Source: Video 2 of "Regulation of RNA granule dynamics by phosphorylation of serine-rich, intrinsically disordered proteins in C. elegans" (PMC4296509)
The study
The authors study P granules, the RNA- and protein-containing granules of the C. elegans germline, which have no membrane. They film them in live early embryos and test the roles of a kinase, a phosphatase and a group of intrinsically disordered proteins called MEGs.

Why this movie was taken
To compare P granule behaviour in a wild-type zygote (left panel, "WT") and a zygote from a double mutant lacking two MEG genes, meg-3(tm4259) meg-4(ax2026) (right panel). GFP::PGL-1 (green) marks P granules; mCherry::H2B (red) marks chromosomes. Anterior is left, posterior right. Bright red puncta at the anterior (left) side are polar bodies; red puncta above the wild-type embryo are sperm outside the egg shell. Each frame is a maximum intensity projection of 8 planes 1 µm apart, taken every 8 s by spinning-disc confocal; the clock (min:s) runs from 00:00 to 17:52. Playback is 80× real time. No scale bar; embryos are about 50 µm long.

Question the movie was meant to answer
How do the number, size and position of P granules behave over time in each of the two genotypes?

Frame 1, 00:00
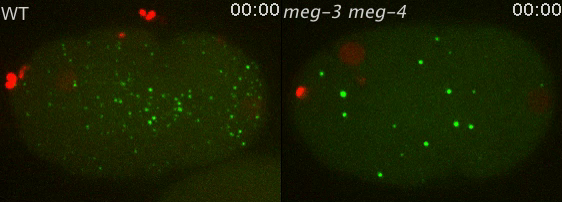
The one-cell C. elegans embryo is preparing to divide into a large somatic daughter (anterior) and a small germline daughter (posterior) that should inherit the P granules. These are condensates of RNA and protein that exchange molecules with the cytoplasm, so PGL-1 can be either in granules or dissolved. From other work, PAR polarity sets up an anterior-rich MEX-5 gradient that favours granule loss there, while granules grow or persist posteriorly and cortically driven flows carry cytoplasm backward. MEG proteins are phosphorylated by the kinase MBK-2 and dephosphorylated by PP2A with PPTR-1. The movie asks what becomes of granule number, size and position without MEG-3 and MEG-4.

Both zygotes are at the pronuclear stage: faint H2B marks an egg pronucleus near the anterior and a sperm pronucleus near the posterior, still far apart. The wild-type cortex is indented, probably by pseudocleavage, suggesting that the actomyosin cortex is contracting. Wild-type PGL-1 is in scores of small granules, already denser in the central and posterior cytoplasm but still present anteriorly, so segregation is under way but incomplete. The mutant has only about a dozen conspicuous granules, many larger and brighter, scattered at both ends. PGL-1 can therefore condense without MEG-3/4, but granule number and distribution already differ.

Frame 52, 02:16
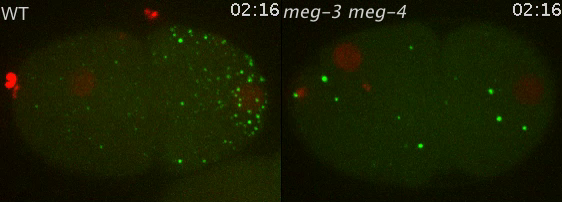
The wild-type zygote is now concentrating its P granules in the future germline half, by transport plus local loss. Central granules stream toward the sperm pronucleus and gather around it, while a bright granule near the posterior cortex travels anteriorly, toward the deepening pseudocleavage furrow. These opposite paths fit anterior cortical flow balanced by posterior flow through the interior. The anterior half keeps only sparse, faint granules; most probably dissolved there, since flow alone would not explain their dimming, although some could have left the 8 µm imaged depth.

The mutant's flows seem to work: its cortex also furrows, its three bright central granules drift posteriorly, and those near the anterior pole move farther forward. A few granules dim or vanish, but bright ones persist anteriorly and no crowd of small granules appears posteriorly. The defect therefore probably lies less in transport than in forming or stabilising many granules posteriorly and clearing them anteriorly.

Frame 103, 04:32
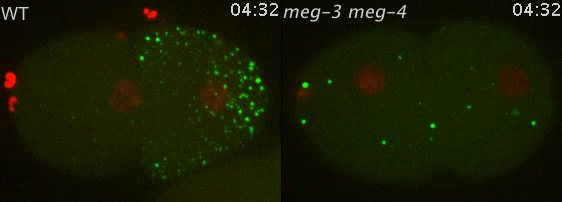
The wild-type zygote has nearly completed its P granule asymmetry before mitosis. The anterior is almost cleared, while posterior granules become more conspicuous and many brighten, probably by taking up PGL-1 made available by anterior dissolution. As the sperm pronucleus moves inward toward the egg pronucleus, most granules stay near the posterior cortex, so their earlier gathering around it was not firm attachment. Cortical granules stop at the pseudocleavage furrow and one turns inward along it, supporting a flow that recirculates there. H2B in the egg pronucleus becomes clumpy, suggesting chromosome condensation.

The mutant's pronuclei also approach, but its granules do not follow the same pattern. Two large posterior granules blur one after the other, each within about half a minute, into wider, faint patches that linger. A granule sinking out of the imaged depth would look like this, so dispersal is not shown. Meanwhile a large granule reaches the anterior pole and stays bright. Without MEG-3/4, then, granules do not build up posteriorly or clear anteriorly, although flow continues.

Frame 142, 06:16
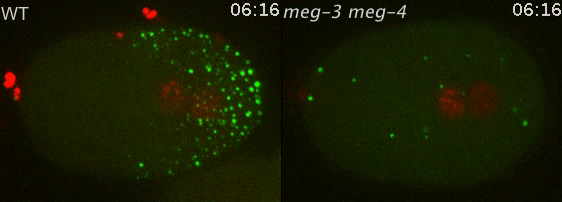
The zygotes bring their parental genomes together as the cortex relaxes, and the wild type keeps its P granules posterior even so. Its pseudocleavage furrow disappears, yet the granule front stays near mid-embryo and nothing refills the anterior. The furrow is therefore not a barrier holding granules back; the anterior cytoplasm itself probably disfavours them. Many posterior granules look larger and brighter, which fits PGL-1 uptake, though fusion could contribute.

In both embryos the egg pronucleus meets the sperm pronucleus in the posterior half. From other work, dynein draws it along microtubules from the sperm centrosomes. Its H2B resolves into threads as chromosomes condense for mitosis.

The mutant meets on a similar schedule, so a stalled cell cycle is unlikely to explain its granule defect. Its brightest central granule fades to a diffuse patch and the large anterior one also dims late, while a posterior granule sharpens about where one had blurred, at 06:00, then blurs again. Granules therefore drift in and out of the imaged depth, so the fading ones need not be losing PGL-1. The few survivors still sit at both ends.

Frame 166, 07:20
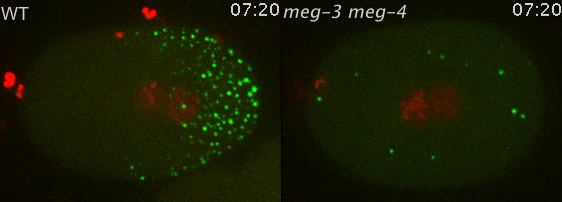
The zygotes are now centring their joined pronuclei for division, and the wild type keeps its P granules behind as they move. Both pairs travel anteriorly, the mutant's to mid-embryo and the wild type's not quite that far. From other work, dynein pulling on microtubules from the sperm centrosomes drives this. Most wild-type granules stay in the posterior half; one bright granule overlies the sperm pronucleus and keeps pace, perhaps carried or caught on it. H2B in the wild-type egg pronucleus thickens into rods, so chromosome condensation is advancing.

The mutant still has only about ten granules, at both ends. Two diffuse posterior patches sharpen into bright granules within tens of seconds, close to where large granules had blurred before, while an anterior granule blurs and vanishes. Drift through the imaged depth explains this more simply than dissolution and reassembly, especially as a polar body sharpens too. The scarcity and poor asymmetry of the mutant granules are the firmer findings.

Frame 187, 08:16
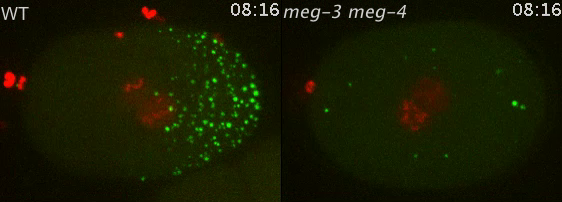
The zygotes are turning their paired pronuclei toward the division axis. From other work, dynein pulls on astral microtubules to place the centrosomes, which lie between the pronuclei, along the anterior-posterior axis. The wild-type pair moves about 5 µm to mid-embryo and its axis tilts; the mutant's pair, already central, turns by roughly 45°. Wild-type sperm H2B also resolves into threads.

The wild-type granule over the sperm pronucleus slips to its rear edge, so it lags rather than being firmly attached, and a few rim granules trail along too, perhaps dragged. The rest stay posterior, and the foremost granules near the cortex fade, which probably reflects continued dissolution at the front.

The mutant's few granules drift in the same sense as its turning pronuclei, anteriorly on one flank and posteriorly on the other, so the cytoplasm or whole embryo probably turns. Several dim, including a posterior one, through dispersal or defocus. A bright posterior pair persists, without posterior enrichment like the wild type's.

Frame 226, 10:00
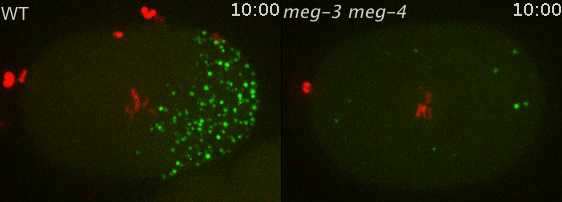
The zygotes enter mitosis and break down their pronuclear envelopes. The soluble H2B haze around the chromosomes disappears from both by about 09:20, probably because unincorporated histone escapes into the cytoplasm. The condensed maternal and paternal chromosomes then draw together across the division axis, most compactly in the mutant by 10:00. This is prometaphase, and the similar timing again argues against cell-cycle delay as the cause of the granule defect.

The wild-type P granules survive this transition. The granule at the rear of the sperm pronucleus stays bright and nearly still after the haze is gone, so an intact nucleus is not needed to hold it there. Leading granules on both flanks and one between the pronuclei fade, moving the front posteriorly, probably by dissolution.

The mutant's anterior and central granules dim, leaving about four clear ones posteriorly. Some residual asymmetry may therefore exist without MEG-3/4. However, a posterior patch sharpens again and another granule appears nearby, so focal drift still limits that reading.

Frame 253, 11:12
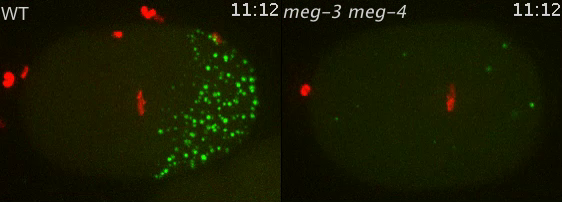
Both zygotes reach metaphase, as microtubules attached to kinetochores align the maternal and paternal chromosomes into one plate across the division axis. The wild-type plate is compact by 10:24; the mutant's two sets line up by about 10:48.

The mutant's chromosomes end about 5 µm farther posterior than at 10:00, while the wild type's stay near mid-embryo. From other work, posterior-biased cortical dynein pulls the spindle off centre under PAR control, so the mutant probably retains working polarity; its MEX-5 gradient is known to be normal (PMC5262379). As the plate shifts, granules on one flank slip about 2 µm anteriorly while those on the other hardly move, so any return flow is one-sided.

Wild-type granules along both flanks also creep slightly anteriorly, but those behind the plate thin out, including the bright one that had survived at the sperm pronucleus. They probably dissolve, though the growing spindle aster may also exclude them.

The mutant's brightest posterior granule abruptly becomes a diffuse patch while another granule sharpens, which fits focal shift better than dispersal. Only about five granules remain clear.

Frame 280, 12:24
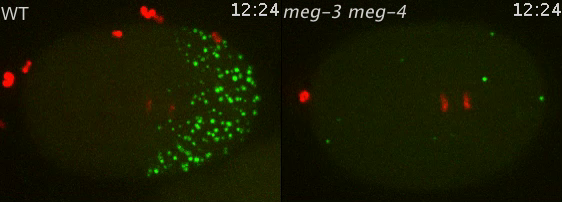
Both zygotes enter anaphase: each single H2B plate at 11:44 is two parallel sets by 12:00 and roughly 5 µm apart by 12:24. From other work, separase cleaves cohesin to free the sister chromatids, and pulling on astral microtubules then drives most of this separation. The wild-type plate first shifts about 2 µm posteriorly, so its spindle also goes off centre, just later than the mutant's. The mutant's spindle tilts and swings sideways before levelling, probably the rocking produced by cortical dynein. With similar timing and displacement, a gross polarity or force defect is unlikely to explain its granule phenotype.

Wild-type P granules remain abundant and posterior through anaphase, but most lie behind and along both flanks of the advancing chromosomes, perhaps partly displaced by the aster.

The mutant's diffuse posterior patch sharpens into its brightest granule, and another granule appears anteriorly. Focal shift is the simplest reading. The few granules still occupy both future daughters.

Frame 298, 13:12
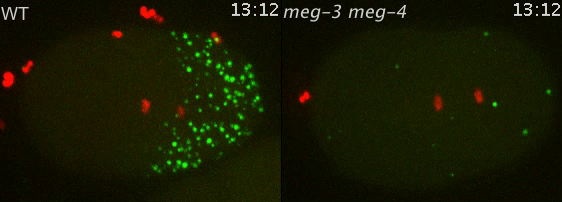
Both zygotes are in later anaphase, still pulling their chromatids apart. Between 12:24 and 13:12, the two H2B sets move from about 4.5 to 7 µm apart in the wild type and to just over 8 µm in the mutant. The wild-type spindle now rocks: its posterior chromosomes swing about 3 µm from side to side and back roughly every 24 s. The mutant's spindle mostly stays tilted. From other work, alternating cortical dynein pulls on astral microtubules produce this rocking.

Wild-type P granules remain posterior but thin out around and just behind the posterior chromosomes, leaving dense groups on both flanks and at the rear cortex. The growing aster and spindle motion probably push them aside, as their abundance elsewhere argues against general dissolution.

The mutant's bright granule fades, then reappears sharply behind the posterior chromosomes, while two others appear abruptly posteriorly and on a flank. Focal movement remains likelier than new assembly. Two anterior granules persist faintly, so partitioning is still incomplete. Neither embryo shows a cleavage furrow yet.

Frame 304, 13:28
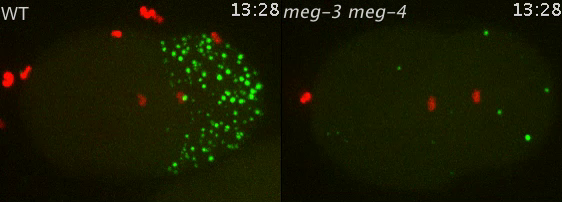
Both zygotes continue anaphase, and rocking is now moving the wild-type cytoplasm along with the spindle. The wild type's two H2B sets separate from about 7 to 7.5 µm and the mutant's from about 8 to 9 µm. The wild-type posterior set also swings roughly 3 µm sideways, while the mutant's spindle keeps its tilt.

During that swing the wild-type granule front shifts posteriorly by about 3 µm on one flank and anteriorly by about 2 µm on the other. The spindle and its asters probably stir the granules, since local dissolution would not explain the opposite advance. They stay posterior and abundant, so this stirring does not undo segregation. One granule now overlies the posterior chromosomes, more likely by passing in projection than by attachment.

In the mutant, the granule behind the posterior chromosomes dims while two others brighten nearly in place, again fitting focal movement. A few weak anterior granules remain. Neither embryo has a clear cleavage furrow.

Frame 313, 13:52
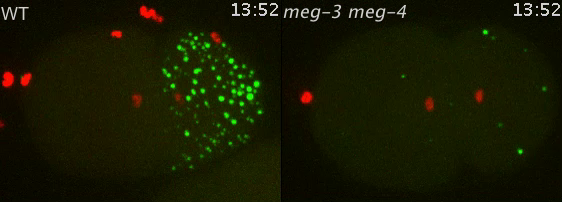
Both zygotes are starting cytokinesis while anaphase spindle elongation continues. Shallow indentations mark both flanks of the mutant between its chromosome sets, and the wild type begins to indent near its granule front. From other work, RhoA-driven actomyosin contraction, positioned by the spindle and asters, makes this furrow. H2B separation reaches just over 8 µm in the wild type and about 10 µm in the mutant.

Wild-type P granules therefore lie almost entirely on the germline side before the cells separate. They remain mobile: the leading granules on one flank move inward beside the young furrow, and the granule that overlay the posterior chromosomes travels about 7 µm sideways, confirming it was not attached. Spindle rocking and furrow-associated flow probably drive this. The posterior H2B dims and returns, probably as the spindle tilts in depth. At the rear cortex two touching granules become an oval at 13:36 and one larger, round granule by 13:44, probably a fusion, though overlap in depth is possible.

The mutant leaves one clear granule in its future somatic cell and several dimming or shifting posteriorly: partitioning is biased but sparse and incomplete.

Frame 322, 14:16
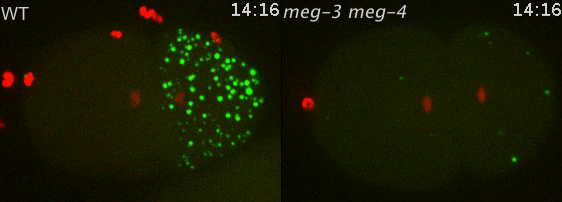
Late anaphase is now stirring the wild-type germline half as a whole without undoing segregation. Its P granules circulate around a nearly still granule behind the chromosomes: those at the rear slide along the cortex, those on the leading flank move anteriorly, and those at the front cross inward past the chromosomes. Most of the leading-flank motion occurs in the first 16 s, then nearly stops. This coherent swirl fits bulk cytoplasmic flow, probably driven by late aster rocking or asymmetric furrow contraction, rather than granules crawling individually. The large round granule formed at the rear stays single as it moves, which supports fusion, while its other neighbours pass close without merging.

Chromosome separation reaches nearly 9 µm in the wild type and 11 µm in the mutant, with little clear furrow deepening in either.

The mutant's brightest granule moves about 2 µm anteriorly along its flank, so its cytoplasm also flows. Its anterior and other posterior granules dim, through dispersal or focal shift, and no new crowd replaces them.

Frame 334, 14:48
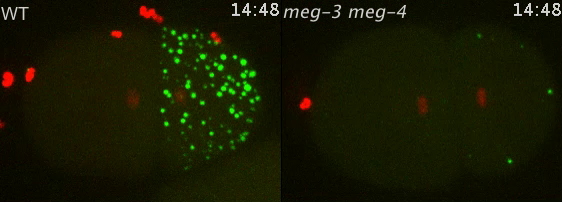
Both zygotes are in late anaphase and probably gathering cortex toward the division plane. H2B separation reaches about 10 µm in the wild type and 12 µm in the mutant, mostly because the anterior sets keep moving forward. The H2B sets look fainter and broader, which may be early decondensation or a tilt in depth.

The wild-type swirl has calmed at the rear, but leading granules on one flank slide about 2 µm anteriorly, and some beside the chromosomes move sideways. The granule front becomes a nearly straight line across the embryo, where the future germline cell should be cut off. Flow toward the furrow probably lines them up there, perhaps with anterior dissolution setting the limit.

The mutant's granules on both flanks also creep 1-1.5 µm anteriorly toward its shallow furrow, supporting such flow. Its last clear anterior granule fades by 14:32 and does not return, leaving about four, all posterior. Loss or defocus could explain this; either way the clear granules now lie on the germline side, and scarcity is the stronger defect.

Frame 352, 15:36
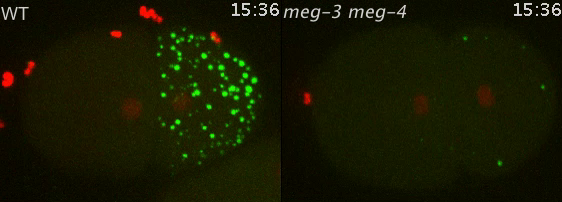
Both zygotes are ending mitosis and starting to rebuild their nuclei. The H2B masses become fainter, broader and rounder, most clearly in the wild type, which favours chromosome decondensation over the tilt I considered earlier. Nuclear envelopes are probably re-forming, though none is labelled. Separation grows only about 1 µm, to roughly 11 µm in the wild type and 13 µm in the mutant, so spindle elongation is slowing.

Wild-type P granules now hold their territory: the front stays straight, and the large rear granules barely rearrange. Two granules just behind the posterior nucleus draw together until they touch, perhaps beginning to fuse, while a few at the front fade, through dissolution or defocus.

The mutant's flank granules travel about 2-3 µm anteriorly toward the furrow but remain on its germline side. This supports continuing cortical flow during cytokinesis. Its granules stay few and dim as nuclei re-form, so exit from mitosis brings no visible recovery of granule number.

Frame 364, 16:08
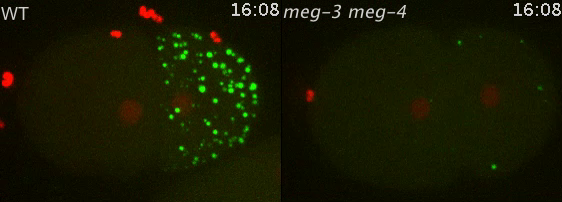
Both zygotes are in telophase, rebuilding round daughter nuclei. The patchy H2B masses become smooth, pale discs, as expected when chromosomes decondense inside re-forming envelopes. H2B separation holds near 11 µm in the wild type but reaches about 14 µm in the mutant.

The two wild-type granules touching behind the posterior nucleus become one larger, round granule by 15:52 and stay so, while a third beside them remains separate. Like the earlier merger at the rear cortex, this fits fusion of liquid-like condensates, although overlap in projection is not excluded. The pair stayed two-lobed in contact for at least 30 s first, so fusion is not immediate. Front granules, including a pair that reaches the nuclear rim, move together about 2-2.5 µm toward one flank. Bulk flow, probably furrow-driven, explains this better than nuclear attachment; several dim.

The mutant's two clearest granules creep about 1.5 µm anteriorly toward the furrow without fusing or growing. A faint spot appears beside the anterior nucleus, so slight leakage into the somatic side remains possible.

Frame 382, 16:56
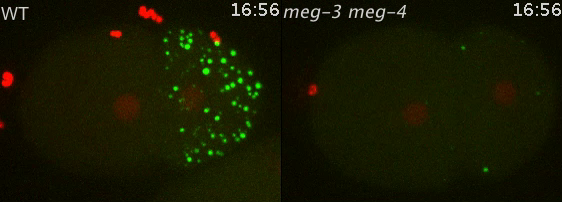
Both zygotes are now separating their daughter nuclei across an established furrow. The nuclei move from about 10.5 to 13.5 µm apart in the wild type, resuming after a pause, and from 14 to 18.5 µm in the mutant. Astral pulling probably still drives this. The furrow indents both flanks of the mutant by about 2 µm and does not visibly deepen, but with no membrane label its progress inside the embryo cannot be read.

In the wild type, P granules across the cell interior shift steadily, about 3-4 µm, toward one flank, while those at the rear cortex hardly move. On the opposite flank the granule front retreats posteriorly and inward, so asymmetric furrow ingression is probably displacing the cytoplasm. The pair at the nuclear rim joins this flow while the nucleus moves posteriorly, confirming it was not attached. The possible fusion product stays a single round granule, which supports fusion.

One mutant granule slides almost 2 µm anteriorly and another moves inward beside the furrow, but both stay on the germline side. The rear ones dim, through loss or defocus, leaving two clear.

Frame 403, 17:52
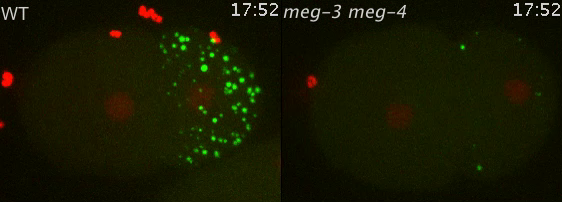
The two zygotes move their rebuilt nuclei apart, from about 13.5 to 16.5 µm in the wild type and 18.5 to 24 µm in the mutant. Continued astral pulling is the likely driver. The mutant's furrow notches both flanks, but with no membrane label the movie does not show whether either embryo has finished dividing.

Wild-type P granules settle in the future germline cell as the earlier flow subsides. Several small granules at the front dim, probably through dissolution, though defocus is possible. Behind the nucleus, granules pack into clusters but mostly remain distinct, so contact alone does not make them fuse quickly. The large round granule turns oval at 17:20-17:28 and is round again by 17:44 without growing clearly. Either a neighbour merged with it or two granules had only overlapped in depth, so its origin by fusion is less certain.

The mutant ends with two clear granules beside the furrow, one having moved about 1 µm anteriorly, plus a few faint ones posteriorly. With polarity, flow and chromosome segregation apparently functioning, MEG-3/4 are probably needed mainly to form or stabilise abundant granules. Without them, few remain for the germline daughter, despite a late posterior bias.

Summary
The one-cell embryo gathers P granules into its future germline half before dividing. Cortical flow drives cytoplasm posteriorly through the interior, while the anterior cytoplasm probably dissolves granules (MEX-5, from other work) and the posterior lets them persist and take up PGL-1.

At 00:00 the wild type has scores of small granules, including anterior ones. By 04:32 the anterior is almost cleared. Segregation survives furrow relaxation and pronuclear meeting (06:16), centring (07:20) and nuclear envelope breakdown (by about 09:20). Metaphase comes at 10:24-11:12 and anaphase at about 12:00, after which the rocking spindle stirs the granules without undoing their asymmetry. At 14:48 they end at a nearly straight front, and at 17:52 they remain abundant posteriorly.

The mutant furrows, flows, aligns its chromosomes and shifts its spindle posteriorly on a similar schedule. Its dozen or so granules, often large and at both ends at 00:00, dwindle to two clear ones plus a few faint ones. The membrane is unlabelled, so completion of division cannot be read.

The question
In the wild type, about 80 detectable granules start small and widespread (00:00), become roughly 95, posterior and mostly larger (07:20), and stay abundant there, falling to about 60 by 17:52. Their summed signal rises about threefold by 14:24, then declines. In the mutant, number falls from about a dozen (00:00) to ten (07:20), six or seven (13:12), four (14:48) and two clear ones (17:52), and summed signal falls to about a seventh. They stay at both ends until anaphase, and the clear survivors are posterior only from about 14:32.

The movie answers clearly for this pair in number and position, but only partly for size and the fate of single mutant granules. Several blur and sharpen again as they drift through the 8 µm imaged depth, and bleaching probably accounts for part of the dimming, since the mutant's cytoplasmic signal also falls by about half. One embryo per genotype shows no variability. In a companion movie, a meg-3 single mutant still collects many small granules posteriorly, so MEG-4 probably covers part of the loss.

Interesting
1. The mutant starts with granules larger than most wild-type ones, then loses them. PGL condensates are described as inherited from the oocyte (PMC8238508), yet P granules also disassemble at ovulation and reform (PMC5262379). The large ones may therefore be remnants or new assemblies; PGL-1 assemblies in this mutant are reported to be transient (PMC5262379). The early size difference is clear; the origin is a guess. Photoconverting PGL-1 in oocytes and imaging full depth would test it, with bleaching controls.

2. Wild-type granules cluster but rarely merge; two probable fusions were seen (13:28-13:44 and 15:44-15:52), and each was round within about 16 s, the second after at least 30 s of contact. The second product briefly turned oval at 17:20, so overlap is not excluded. Contact may be the slow step: MEG-3 forms low-dynamic assemblies on the granule surface that stabilise granules (PMC11266749). I am moderately sure that merging is rare. Faster, deeper imaging, half-granule FRAP and tagged MEG-3 would test this.

3. The wild-type front becomes straight at 14:48, while mutant flank granules creep toward the furrow. Flow may gather granules at the division plane while anterior dissolution sets the limit. Yet clear mutant granules last in the anterior for some 14 minutes, although the MEX-5 gradient is normal without MEG-3/4 (PMC5262379), so MEX-5 probably acts mainly through MEG-3/4. The front is clear; the mechanism is uncertain. Tracking inert particles would isolate flow, and blocking the furrow (RhoA or its activator) or flattening the MEX-5 gradient would separate the two.

